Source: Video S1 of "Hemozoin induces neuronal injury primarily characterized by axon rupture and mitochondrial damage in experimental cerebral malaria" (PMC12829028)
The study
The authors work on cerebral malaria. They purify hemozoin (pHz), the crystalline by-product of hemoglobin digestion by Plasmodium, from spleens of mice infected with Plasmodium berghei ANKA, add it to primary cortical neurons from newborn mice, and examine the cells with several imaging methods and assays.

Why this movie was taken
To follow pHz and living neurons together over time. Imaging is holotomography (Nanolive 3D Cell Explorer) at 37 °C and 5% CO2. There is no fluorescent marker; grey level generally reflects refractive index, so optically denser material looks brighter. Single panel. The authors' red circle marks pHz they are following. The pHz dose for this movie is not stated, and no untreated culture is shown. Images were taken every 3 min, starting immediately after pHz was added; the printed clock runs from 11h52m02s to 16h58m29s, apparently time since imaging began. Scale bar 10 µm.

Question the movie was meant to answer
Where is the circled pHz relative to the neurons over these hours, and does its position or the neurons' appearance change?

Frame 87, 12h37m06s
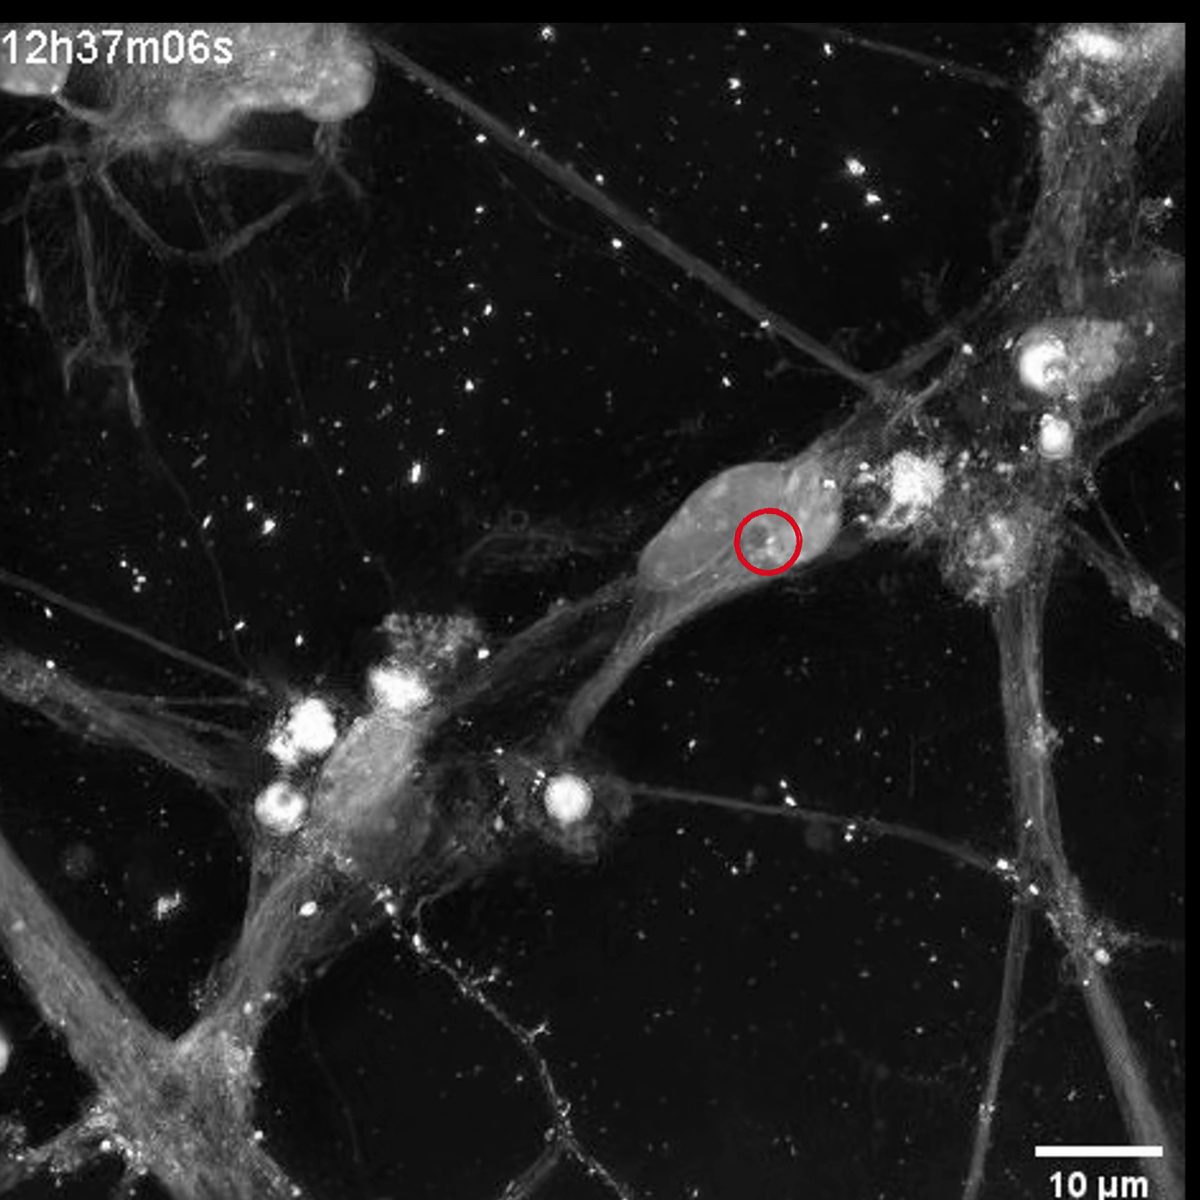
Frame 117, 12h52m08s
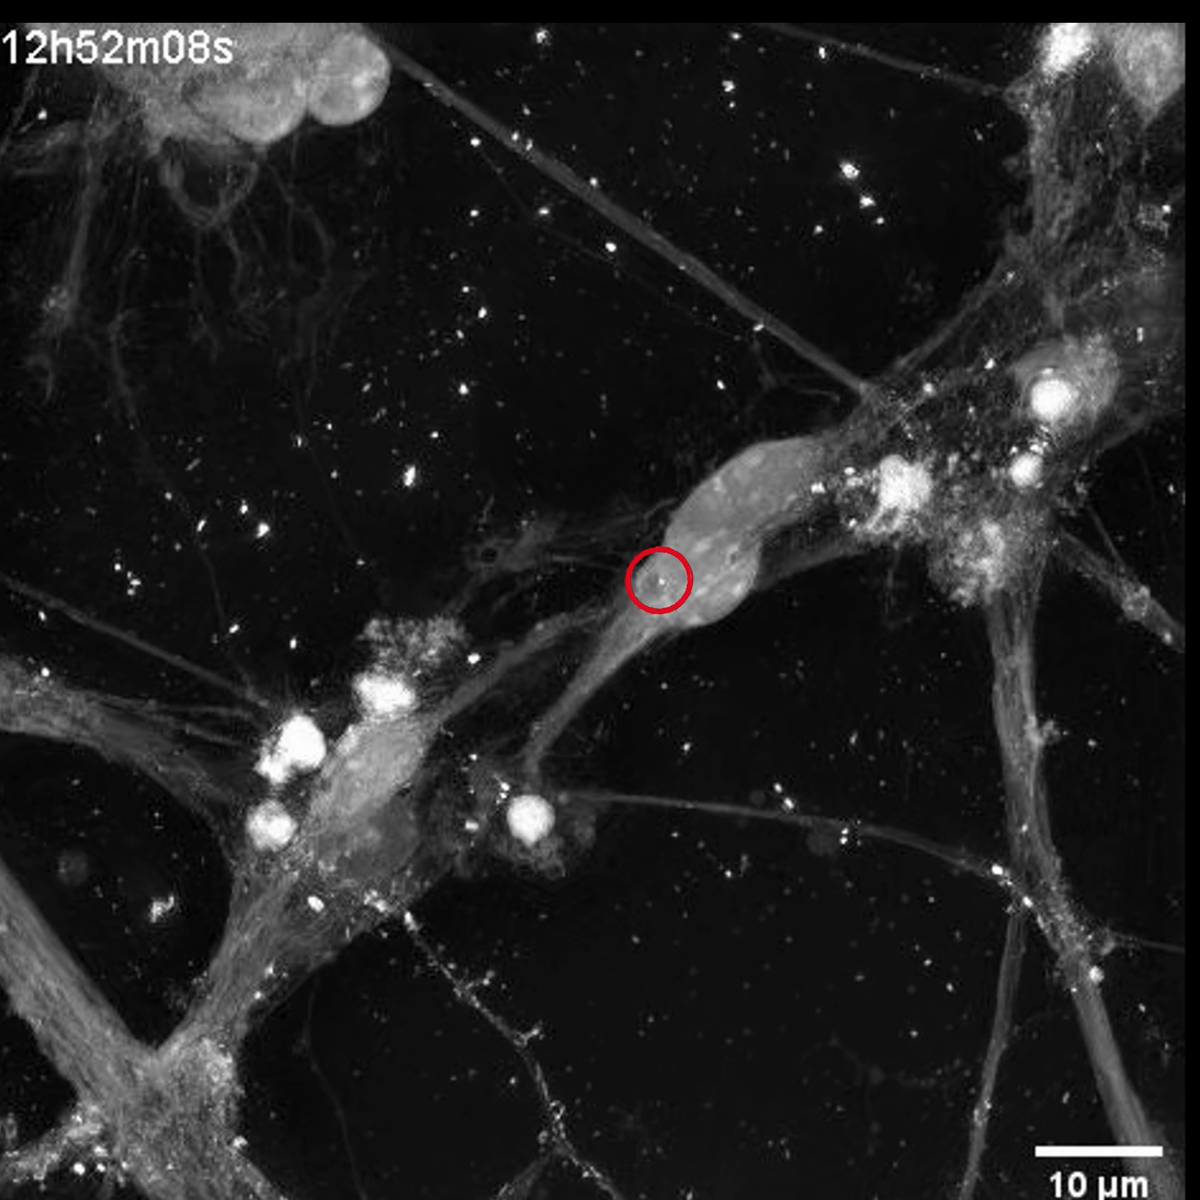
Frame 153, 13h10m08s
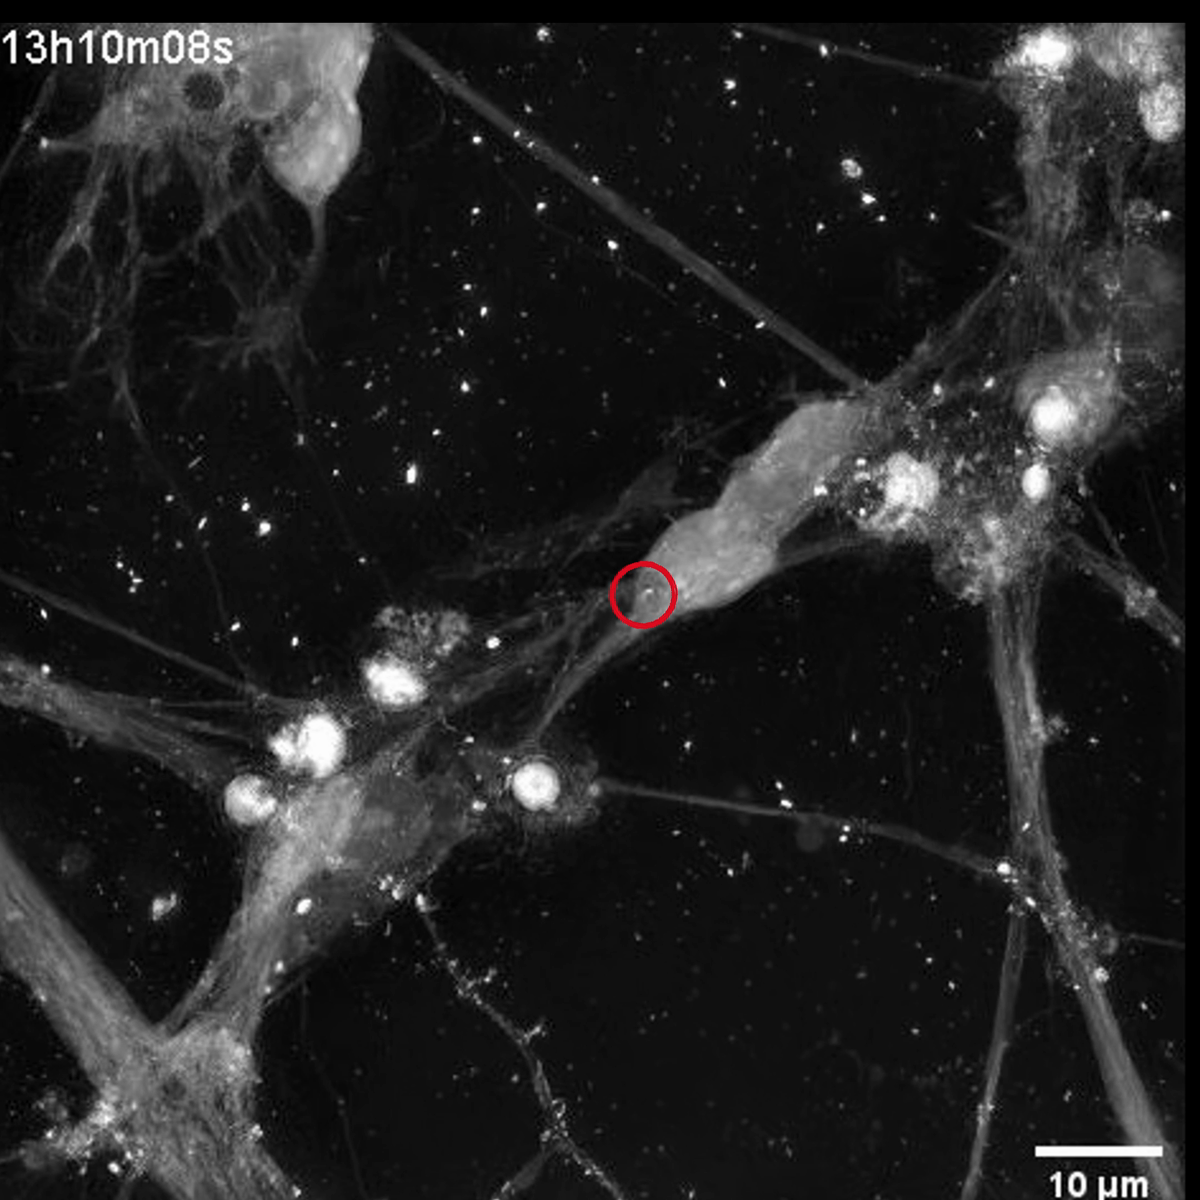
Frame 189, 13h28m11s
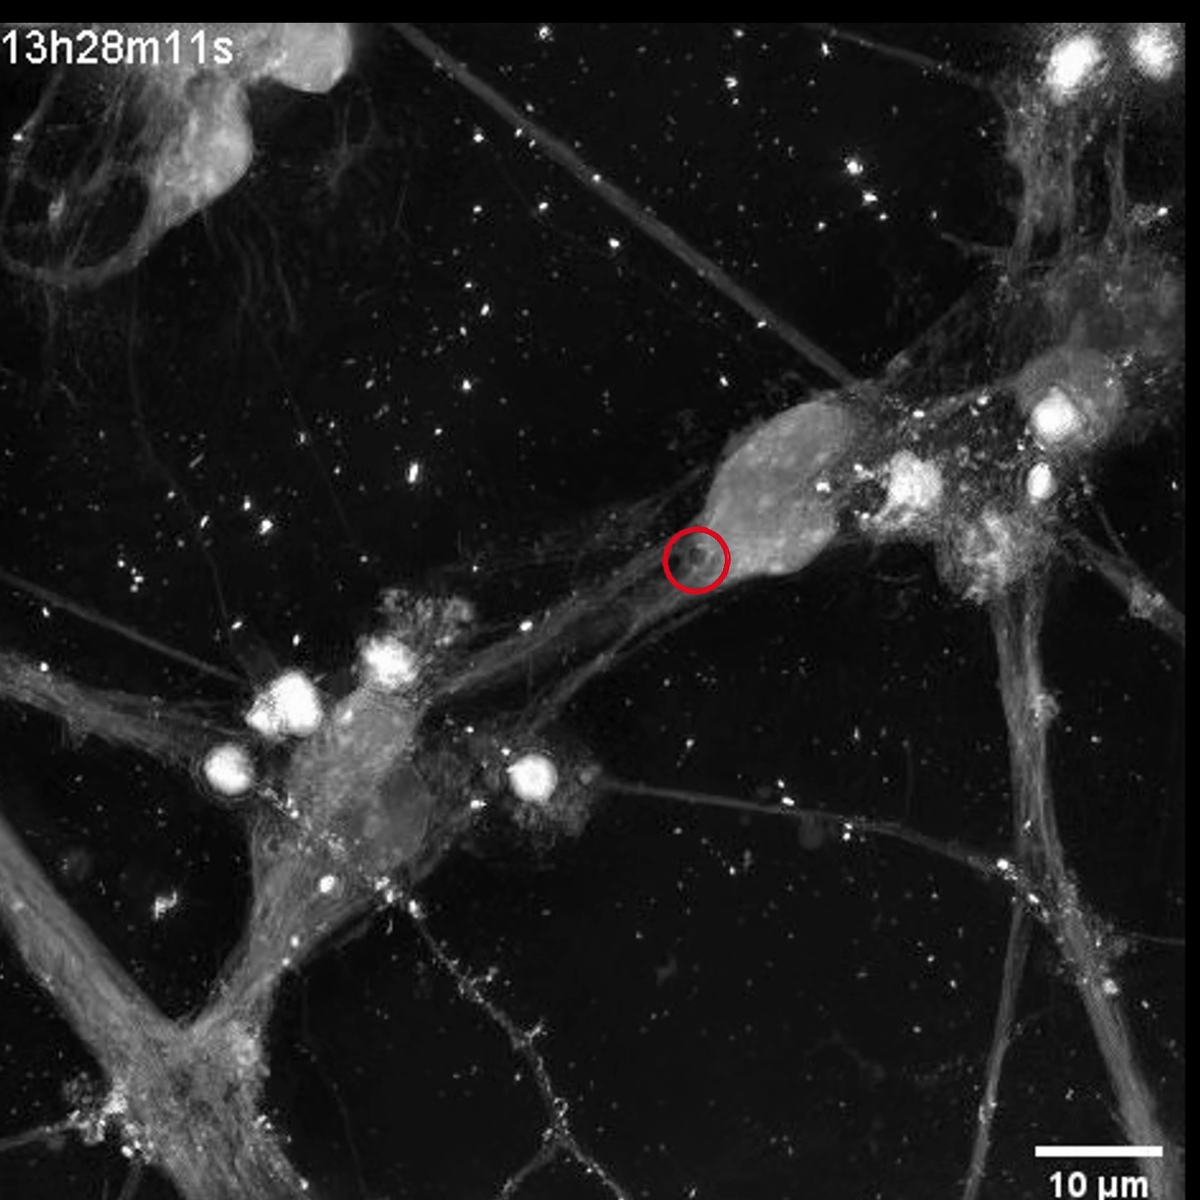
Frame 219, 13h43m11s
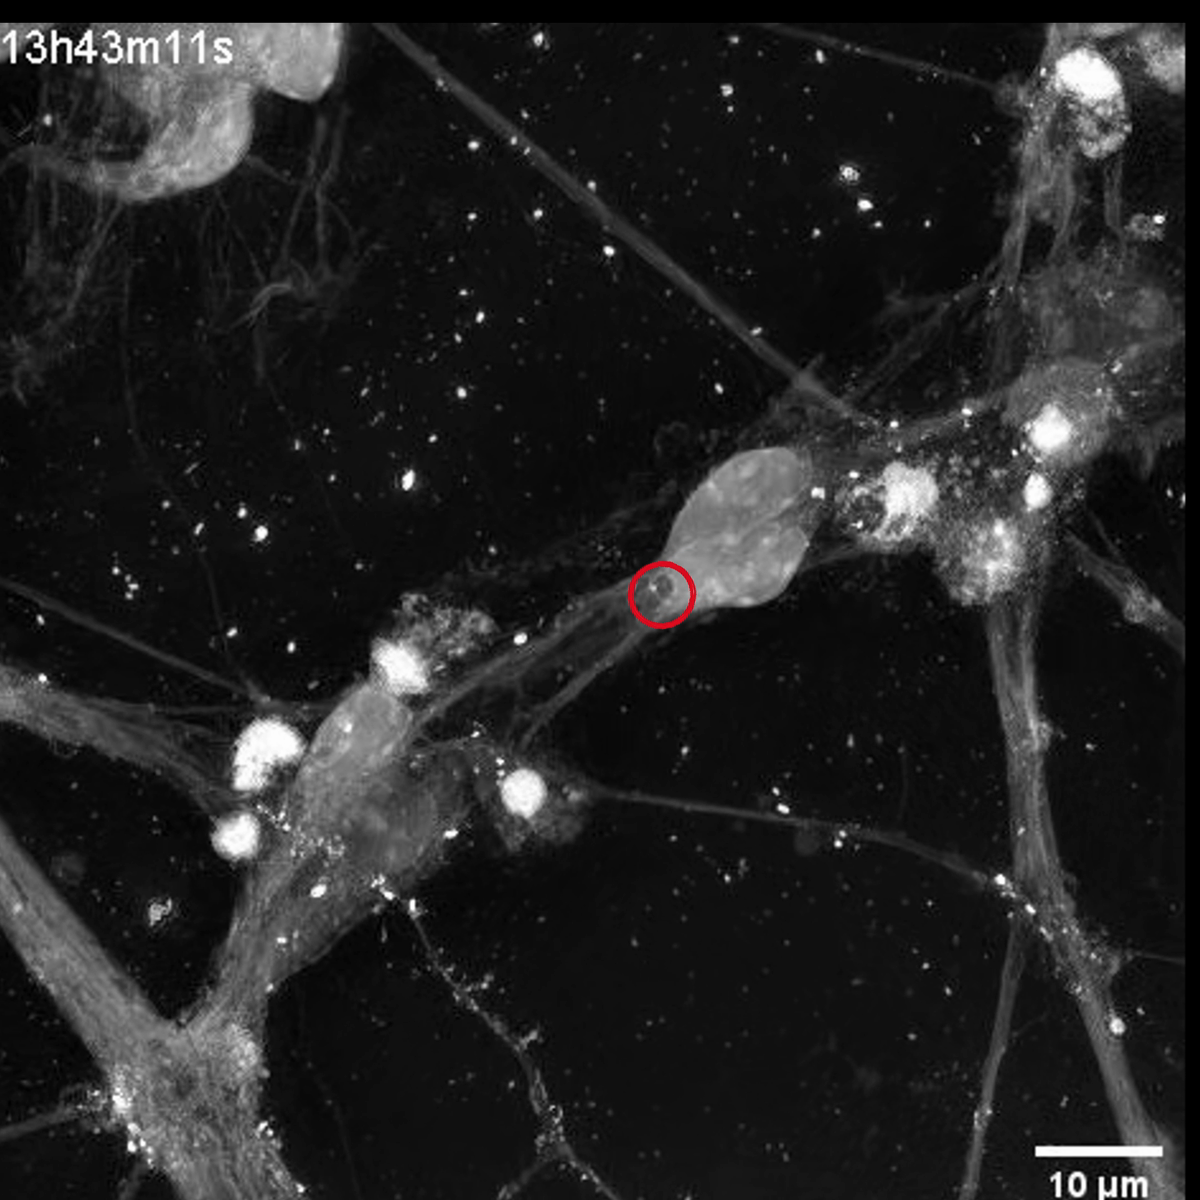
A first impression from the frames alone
A small round, less dense compartment recurs beside the pHz and can be seen when the crystal cannot. Seen: a less dense zone about 1.5 to 2 µm wide lies beside or around the speck from about 12h28. The speck changes place relative to it and lies between two such zones at 13h43. At 13h28 the zone is clear while the speck is hard to see. Inference: a fluid-filled endocytic vacuole with a loose crystal would do this, which would be notable for a neuron. A halo next to a strongly scattering or absorbing crystal is the main rival. Round zones in the upper cluster without circled pHz show that vacuoles need not contain it.

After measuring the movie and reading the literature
Malaria crystal sits beside a small cell vacuole
For about three hours one malaria pigment speck, at the end of a moving nerve-cell body, is usually next to a small round low-density pocket that looks like a fluid vacuole, which fits the paper's own electron micrographs at 48 hours.

A cell that swallows a particle with fluid should show, in refractive-index imaging, a bright crystal in or against a darker sphere. The first reader saw this beside the circled hemozoin and asked whether it is a vacuole or an optical halo. The decisive tests (single optical sections, a dextran or LAMP1 label, surface-held crystals on fixed cells) cannot be run here, and there is one circled speck in one movie.

The dark zone is there. The file holds 103 distinct time points. From 12h28 to about 15h43 a closed dark disc lay within the circle at 54 of 66, against 3 of 12 before and 5 of 25 after. It was about 1.3 µm wide and 23-37% dimmer than its rim. Such discs occurred at 12% of random bright soma spots and at 66 of 264 other specks over cell material. In the clearest stretch, 12h34 to 13h07, a round disc sits inside continuous soma signal, far brighter than substrate.

A simple symmetric halo fits poorly. Simulated halos put the fitted centre within 5 px of the speck in 90 of 170 detections; the circled speck did so in 0 of 56, like simulated off-centre discs. The disc is clear at some time points when the speck is dim (f101, f113, f131, f191), and its strength does not follow speck contrast overall (rho 0.11).

Several results limit this. Other cell specks also give off-centre discs, and the darkness around them is at least as one-sided (66 against 55 grey levels), so neither property is specific to a vacuole. Some time points show dark rings centred on the speck, and later disc strength rises slightly with its contrast (rho 0.28). Later darkness may be partly a gap between two cells.

A low-index vacuole, or several, is the best reading (about 70%). Whether the crystal is inside is not shown. Rounds without a speck occur elsewhere, and a ring-like texture precedes the speck's position over the soma, so the pocket cannot be tied to uptake.

The source paper supplies the ordinary explanation: hemozoin in single-membrane vacuoles at 48 h, often off-centre, with empty vacuoles nearby. Its Fig. 3A enlargement shows the speck with a darker surround, unmarked, and its graphical abstract draws hemozoin in a vesicle. Hemozoin-holding vacuoles are known in neutrophils, and aggregates enter neuron-like cells by macropinocytosis. What remains new is the live view of one speck.

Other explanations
1) Halo round a strongly scattering or absorbing crystal, about 12% as main cause. For: dark rings centred on the speck at f173, f203, f437, f503; rho 0.28 in the later part. Against: off-centre fit in 56 of 56 detections, unlike a simulated symmetric halo; disc clear at some dim-speck time points; only about a quarter of other cell specks have one. The real halo shape is unknown, and an asymmetric one was not simulated. The substrate test (dip at 0.7% of 1153 specks) is weak because the background is near the display floor.
2) Gap or fold between overlapping cells, or ordinary texture at a cell edge, about 18% as main cause; most plausible at about f299-f365, where the speck sits in a notch between two nuclei. For: one-sidedness is like that of other cell specks. Against early on: round disc inside continuous soma signal. No matched nuclear-pole control was made.
3) Real vacuoles there for another reason, crystal only a neighbour: compatible with the observation, about 25%. Speck-free dark rounds occur; TEM shows empty vacuoles.
4) Crystal on the surface, pressed into the membrane: not excluded without sections.

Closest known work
Nearest: PMC12829028 (opened; source): same cells and material, pHz in single-membrane vacuoles by TEM at 48 h. Left as new: only the live label-free view of one speck beside such a pocket at about 12.5-15.7 h. PMC7017347 (opened): human neutrophils take hemozoin into phagosomes and vesicles/vacuoles; professional phagocyte. PMC4628302 (opened): aggregates trigger macropinocytosis in neuron-like NSC-34 cells, macropinosomes given as 0.5-10 µm; different cargo. PMC5532600 (opened): endocytosis-dependent cytoplasmic dilation in migrating neurons, a possible ordinary setting; no match for 'vacuol' seen. PMC11496667 (opened): hemozoin on iPSC-derived neurons; no match for uptake or vacuole terms. PMC5896171 (abstract only): tau enters human neurons by endocytosis and macropinocytosis.

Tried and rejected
Bare-substrate halo test: no dip, but clipped near the display floor. One-sidedness as proof of a vacuole: dropped, because other cell specks are at least as one-sided. Off-centre position as specific proof: weakened, since other cell specks share it; it still separates the circled speck from a simulated symmetric halo. Directional profile (toward 68, opposite about 101-113 grey levels) is partly circular. Dating the onset: ring-like texture near the speck already at f23-f35 and 3 of 12 early time points score above 8, so onset at uptake is not claimed. Whole-field disc search mostly returned gaps between debris. A first detector run gave no output.

